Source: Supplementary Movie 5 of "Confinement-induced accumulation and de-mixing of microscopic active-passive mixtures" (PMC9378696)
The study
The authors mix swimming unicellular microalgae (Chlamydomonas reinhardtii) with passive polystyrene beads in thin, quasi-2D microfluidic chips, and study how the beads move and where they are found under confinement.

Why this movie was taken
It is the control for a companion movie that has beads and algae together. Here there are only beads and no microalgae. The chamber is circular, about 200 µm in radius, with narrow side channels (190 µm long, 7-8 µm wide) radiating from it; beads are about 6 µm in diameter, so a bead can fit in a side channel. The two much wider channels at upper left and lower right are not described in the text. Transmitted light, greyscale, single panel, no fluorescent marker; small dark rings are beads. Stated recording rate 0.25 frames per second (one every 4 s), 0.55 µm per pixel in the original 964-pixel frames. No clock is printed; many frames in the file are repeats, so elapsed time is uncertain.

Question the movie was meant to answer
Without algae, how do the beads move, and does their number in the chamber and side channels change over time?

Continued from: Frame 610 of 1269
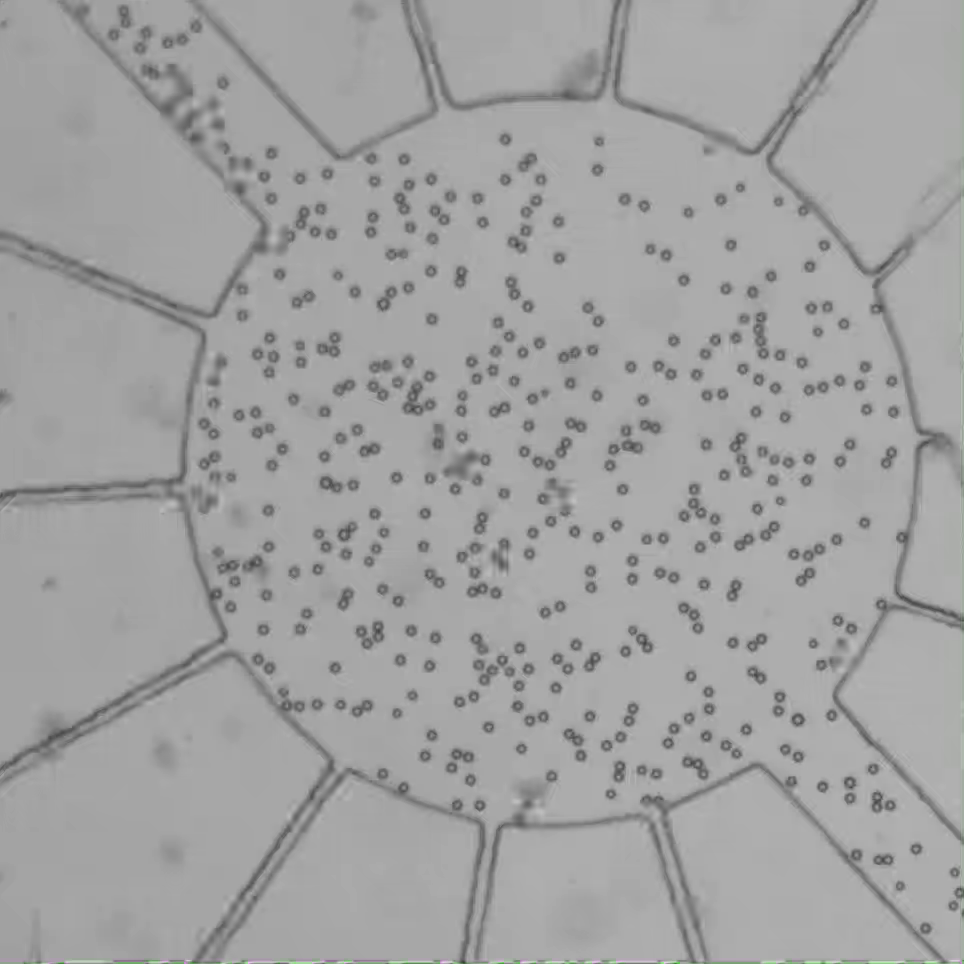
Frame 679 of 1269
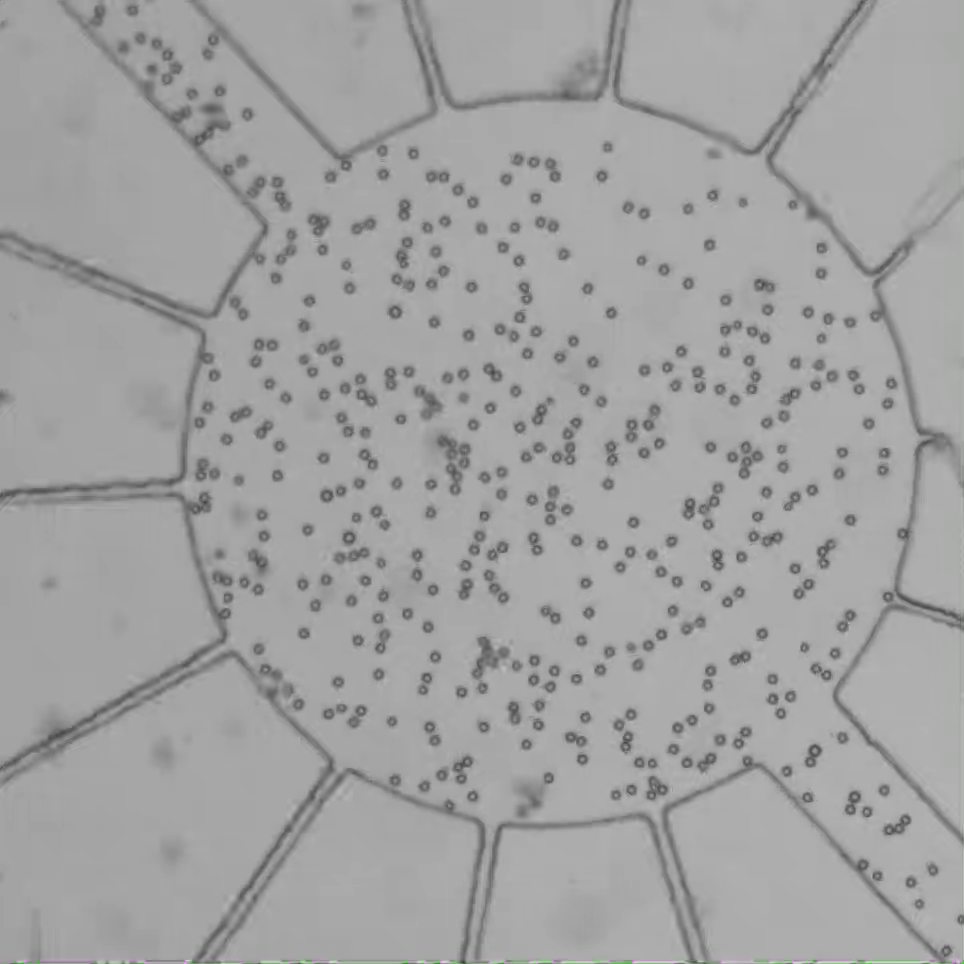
The through-flow remains the only sustained driver, and one bead shows that its motion is directed. A distinctive darker bead near the entrance to the lower-right wide channel advances about 19 µm into it, moving step after step in the same direction rather than wandering back and forth. At 4 s per frame, that is about 0.07 µm per second. Beads in the upper-left channel again come inward, typically by about 14 µm, with those along the walls moving least.

The bead waiting at the mouth above the lower-right channel has moved about 5 µm, closer to the opening, which makes the firm adhesion I raised last time less likely. It is still not inside. Three beads now crowd the bottom mouth where two sat, so even crowding has not forced entry, and the narrow channels remain empty.

In the lower chamber, a loose diagonal row has gradually lined up, with gaps between many of its beads, which favours chance rearrangement over adhesion. Bead number shows no obvious change.

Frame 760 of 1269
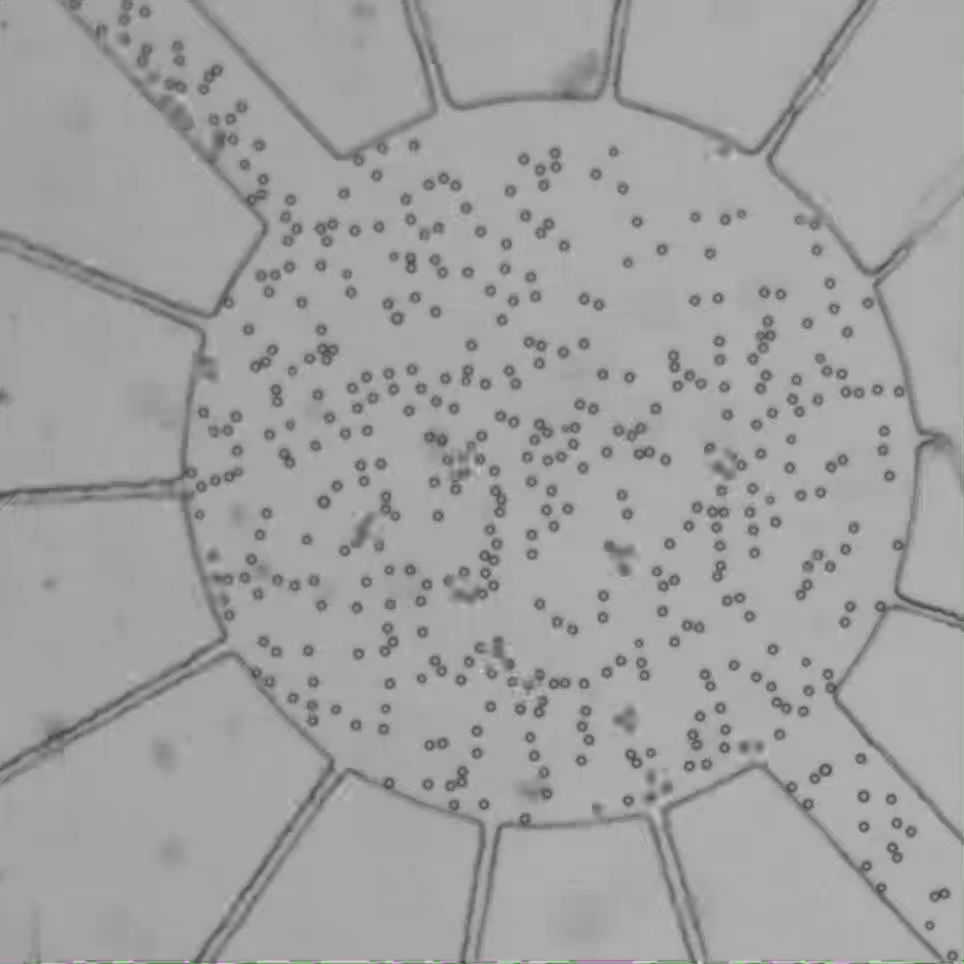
Thermal motion undoes arrangements almost as easily as it makes them. The diagonal row in the lower chamber straightened a little further, then broke up before the interval ended, while a vertical row gathered in the right half. This again argues against strong adhesion. The dark smears cannot count as aggregates, since several appear too abruptly for beads diffusing this slowly.

Beads both leave and reach the narrow mouths. The bead that had edged toward the opening above the lower-right wide channel has backed off by about 6 µm into the chamber. Late in the interval, another worked its way along the wall to the left-hand mouth and reached its lower corner, where the image then blurs across the opening. Three beads still crowd one bottom mouth, and no bead is clearly inside any narrow channel.

The through-flow persists, with upper-left beads moving inward by about 9 µm, up to 16 µm away from the walls, and many lower-right beads outward by 6–16 µm but only 2–7 µm along the nearer wall. A sparse patch in the upper right of the chamber has not filled; at this diffusion rate, thermal smoothing would probably take hours.

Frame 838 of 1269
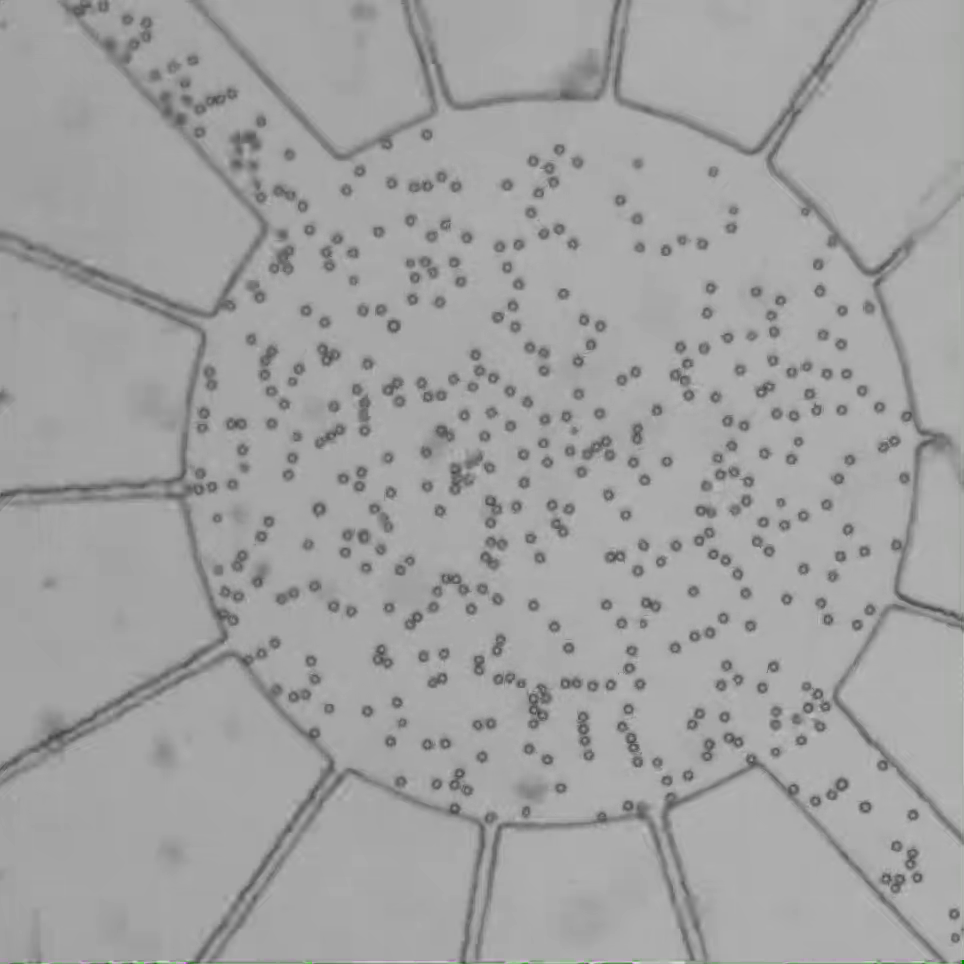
Chance has now brought a bead almost squarely into line with a narrow channel: one beside the lowest mouth has moved about 8 µm and sits in the opening, still not clearly inside. Poor alignment cannot hold this bead back at this moment, so the next test is whether undirected diffusion carries it in or out. At the left-hand mouth, a dark blur has lain across the opening throughout the interval, so the bead that slipped there is probably loitering in the mouth, with a second bead now just outside. The trio at the neighbouring bottom mouth has spread around the opening, and the bead that left the mouth above the lower-right channel has backed off another 6 µm. No narrow channel holds a bead along its length.

The through-flow persists: upper-left beads moved inward by about 12 µm, and those away from the lower-right walls moved outward by 12–15 µm. Several chamber beads are gathering at that exit, as expected where flow converges.

The vertical row in the right half has dissolved, while new short rows have formed near the bottom. The upper-right patch remains sparse, and chamber number shows no obvious change.

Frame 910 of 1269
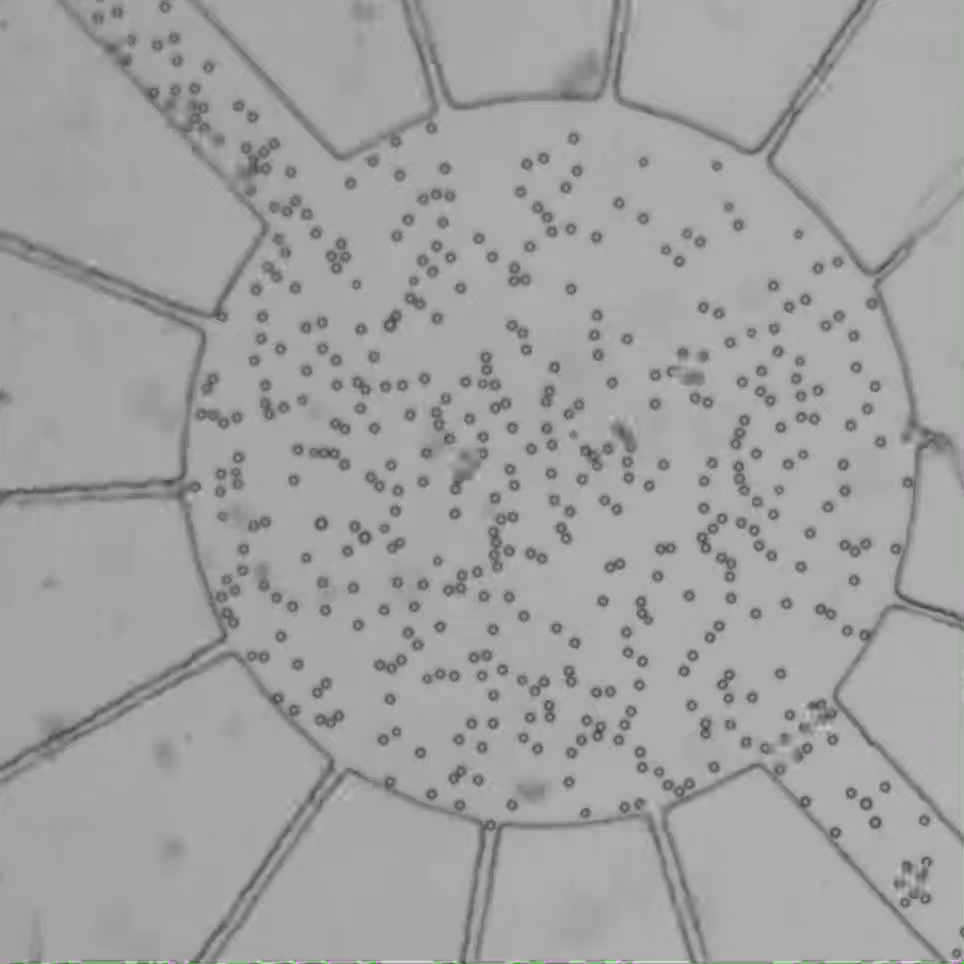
The bead beside the lowest mouth has taken a small step the favourable way: it has moved about 4 µm deeper and now sits between the corners of the narrow channel, though it is not yet clearly inside. That is within thermal range, so luck is enough to bring a bead this far; whether it goes on or backs out remains undecided. The left-hand mouth still shows a dark blur across its opening, with a sharp bead just outside, so a bead probably lingers there too. At the neighbouring bottom mouth, beads still loiter at the corners without entering, and one has drifted about 8 µm to the mouth just below the upper-left wide channel. No narrow channel holds a bead along its length.

The through-flow persists, more slowly than before: upper-left beads moved inward by about 7 µm, seldom more than 11 µm, and lower-right beads outward by about 9 µm, with a recognisable group reaching 12 µm.

In the chamber, the short rows near the bottom have loosened. A vertical row near the centre reformed and lasted through the later part of the interval, so brief, weak attraction remains possible. The sparse upper-right patch and bead number show no obvious change.

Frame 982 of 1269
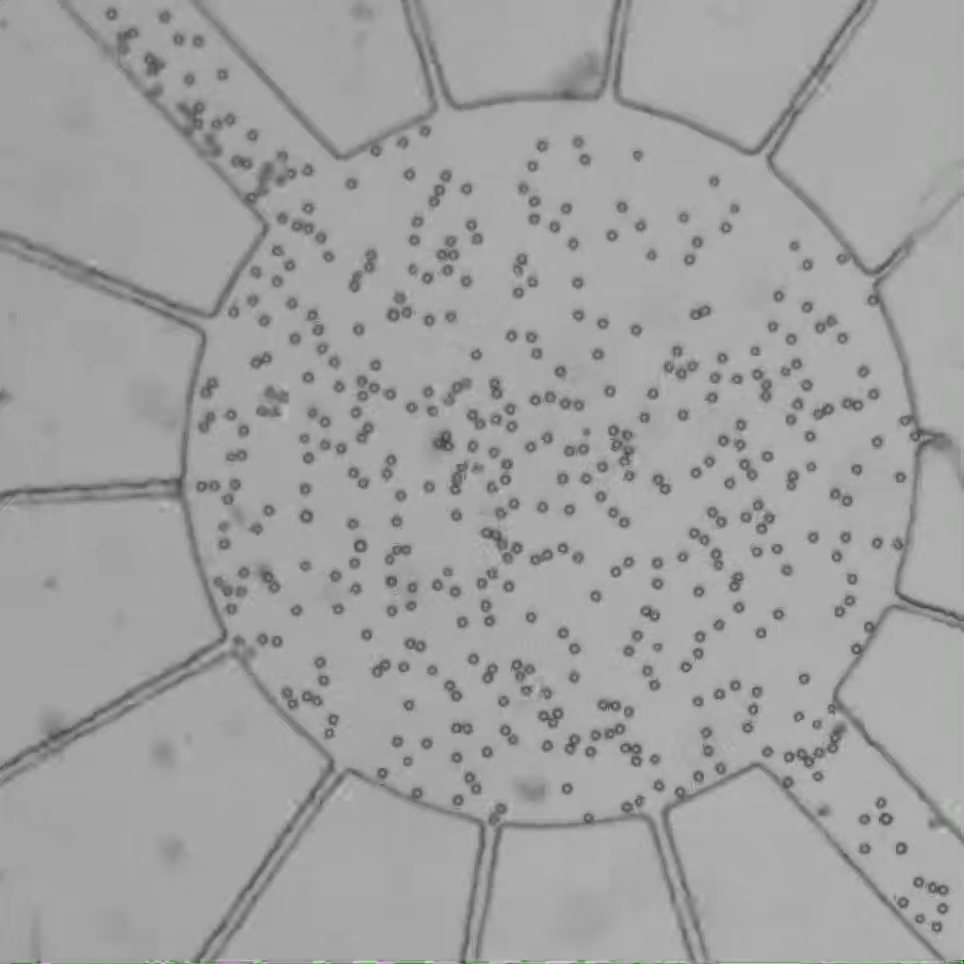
Diffusion has carried the bead at the lowest mouth the wrong way: it has backed out by about 4 µm from between the corners of the narrow channel, and a second bead has come up close behind it on the chamber side. The bead at the mouth just below the upper-left wide channel has also moved about 7 µm away. Without a sustained inward push, the way out is as easy as the way in.

Other mouths gained a visitor. At the left-hand mouth the dark blur has moved a few micrometres inward and now bridges the opening, so a bead probably sits between its corners, about as deep as any so far, with two more lined up outside. A bead has also settled in the right-hand opening, but the walls there appear to pinch together a short way in, so that channel may not be open. No bead lies farther along any narrow channel.

The through-flow persists. A recognisable group leaving the upper-left channel advanced about 15 µm into the chamber with its arrangement kept, while the distinctive darker bead in the lower-right channel moved outward by about 14 µm.

The vertical row near the centre has loosened, so any attraction that held it is weak, and a short horizontal row has formed just above it. The sparse upper-right patch and chamber number show no obvious change.

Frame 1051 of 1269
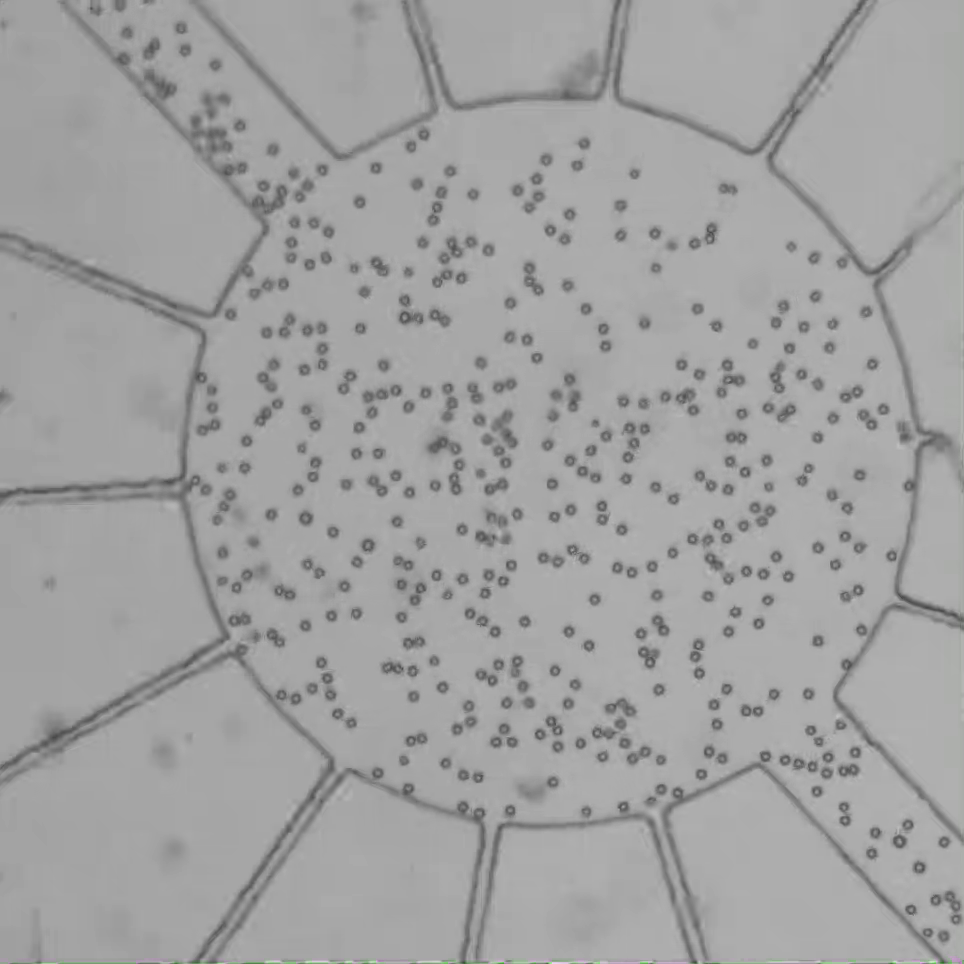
The visits to the narrow mouths again turn over without loading a channel. The two beads stacked at the lowest mouth have separated, and beads now sit beside its two corners, leaving the opening clear. Which went which way is uncertain, but the bead behind did not trap or push the first one in. The bead in the right-hand opening has come out by several micrometres. At the left-hand mouth, the dark blur that probably marks a bead has weakened deeper in and now lies nearer the chamber, with another bead close to the upper corner. At the neighbouring bottom mouth, a bead has moved about 7 µm along the wall to the corner. All of this is within thermal range, and no narrow channel clearly holds a bead.

The through-flow persists. Traceable upper-left beads moved inward by roughly 10–16 µm. The darker lower-right bead moved outward by about 14 µm, while a bead nearer the wall advanced only about 5 µm, again consistent with wall-slowed flow. Beads gathered at the chamber exit have begun passing into that channel, where the visible number has risen from about 20 to 27.

Elsewhere, the short horizontal row has dissolved and a loose arc has formed in the right half. The upper-right patch stays sparse, with no obvious change in chamber number.

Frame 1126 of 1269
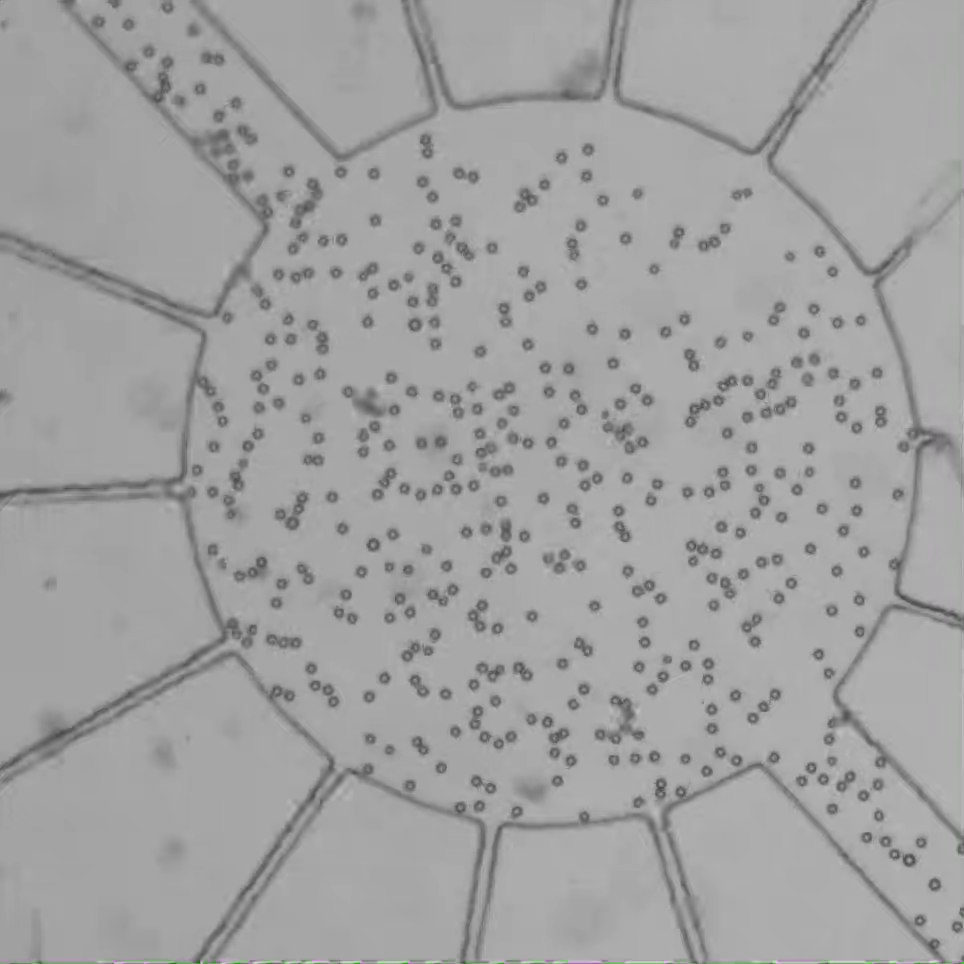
Thermal wandering keeps beads at the narrow mouths but does not move them in. At the left-hand mouth, the dark blur has resolved into a bead sitting at the very edge of the opening, which suggests that the visitor there has drifted a few micrometres back toward the chamber; the bead that had been near the upper corner has moved away along the wall. Beads still sit beside the corners of one bottom mouth, leaving the opening clear, while the group near the other has loosened. At the right-hand mouth, one bead is on a corner and another is just outside. Visits thus continue at several mouths without any clear entry, and the narrow channels still look empty along their length.

The through-flow persists. Upper-left beads moved inward by about 9 µm, seldom more than 14 µm, and two darker beads in the lower-right channel moved outward together by roughly 12–13 µm. Beads that had gathered at the exit continue into that channel.

The loose arc in the right half has broken up, while a diagonal string has formed above it, with gaps that again favour chance encounters over firm adhesion. The sparse upper-right patch and chamber number show no obvious change.

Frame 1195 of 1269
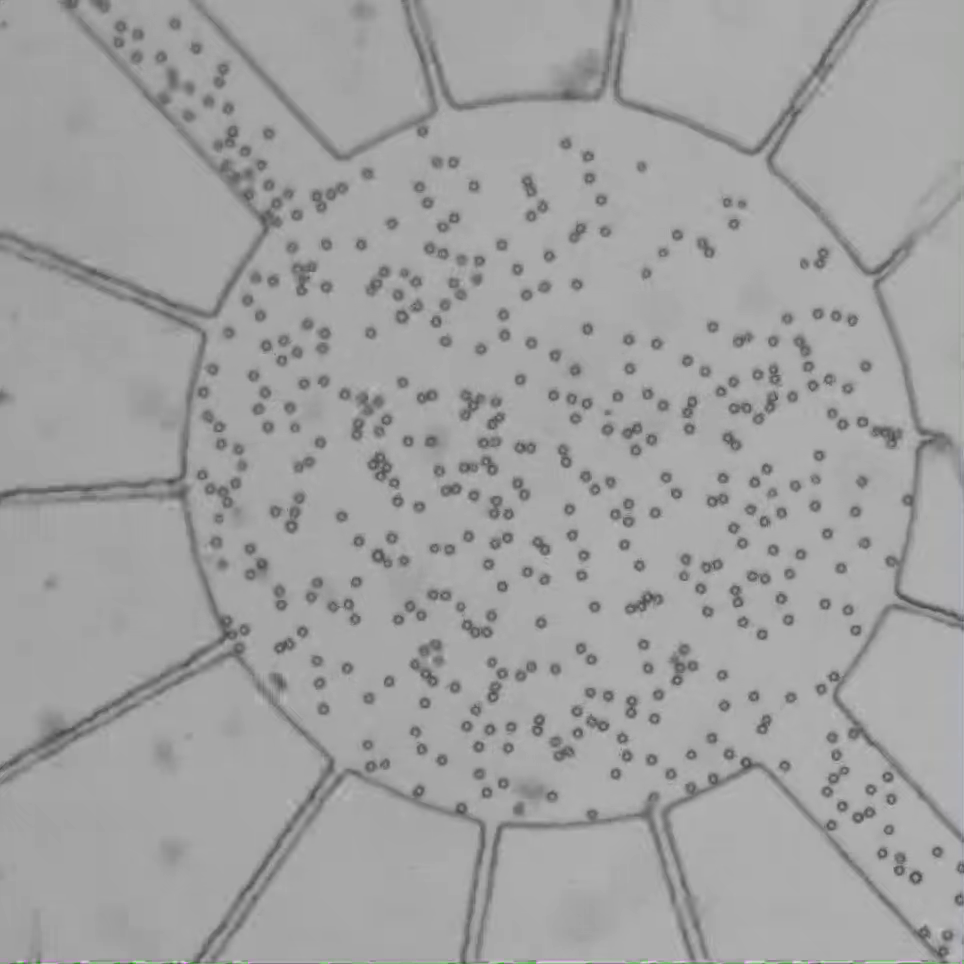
Beads are still being exchanged at the narrow mouths by undirected thermal motion, with no gain inside. The bead that sat in the left-hand opening is no longer a distinct ring, but a dark blur has returned across that opening and deepened slightly, so it has probably slipped back between the corners rather than left. Meanwhile one bead has moved about 5 µm to the lower-left mouth, and another about 8 µm to the bottom mouth nearer the lower-right wide channel. Neither is clearly inside.

At the right-hand mouth several beads have gathered in a loose row pointing at the opening. Inflow is an unlikely cause: the bead closest to that mouth has probably moved back about 8 µm, none has clearly entered, and the channel appears pinched a short way in. Chance crowding is more likely.

The through-flow persists, with upper-left beads moving inward by about 10 µm, seldom more than 13 µm, and a darker lower-right bead outward by about 10 µm. The diagonal string in the right half has broken into pieces, while chamber number and the sparse upper-right patch show no obvious change.

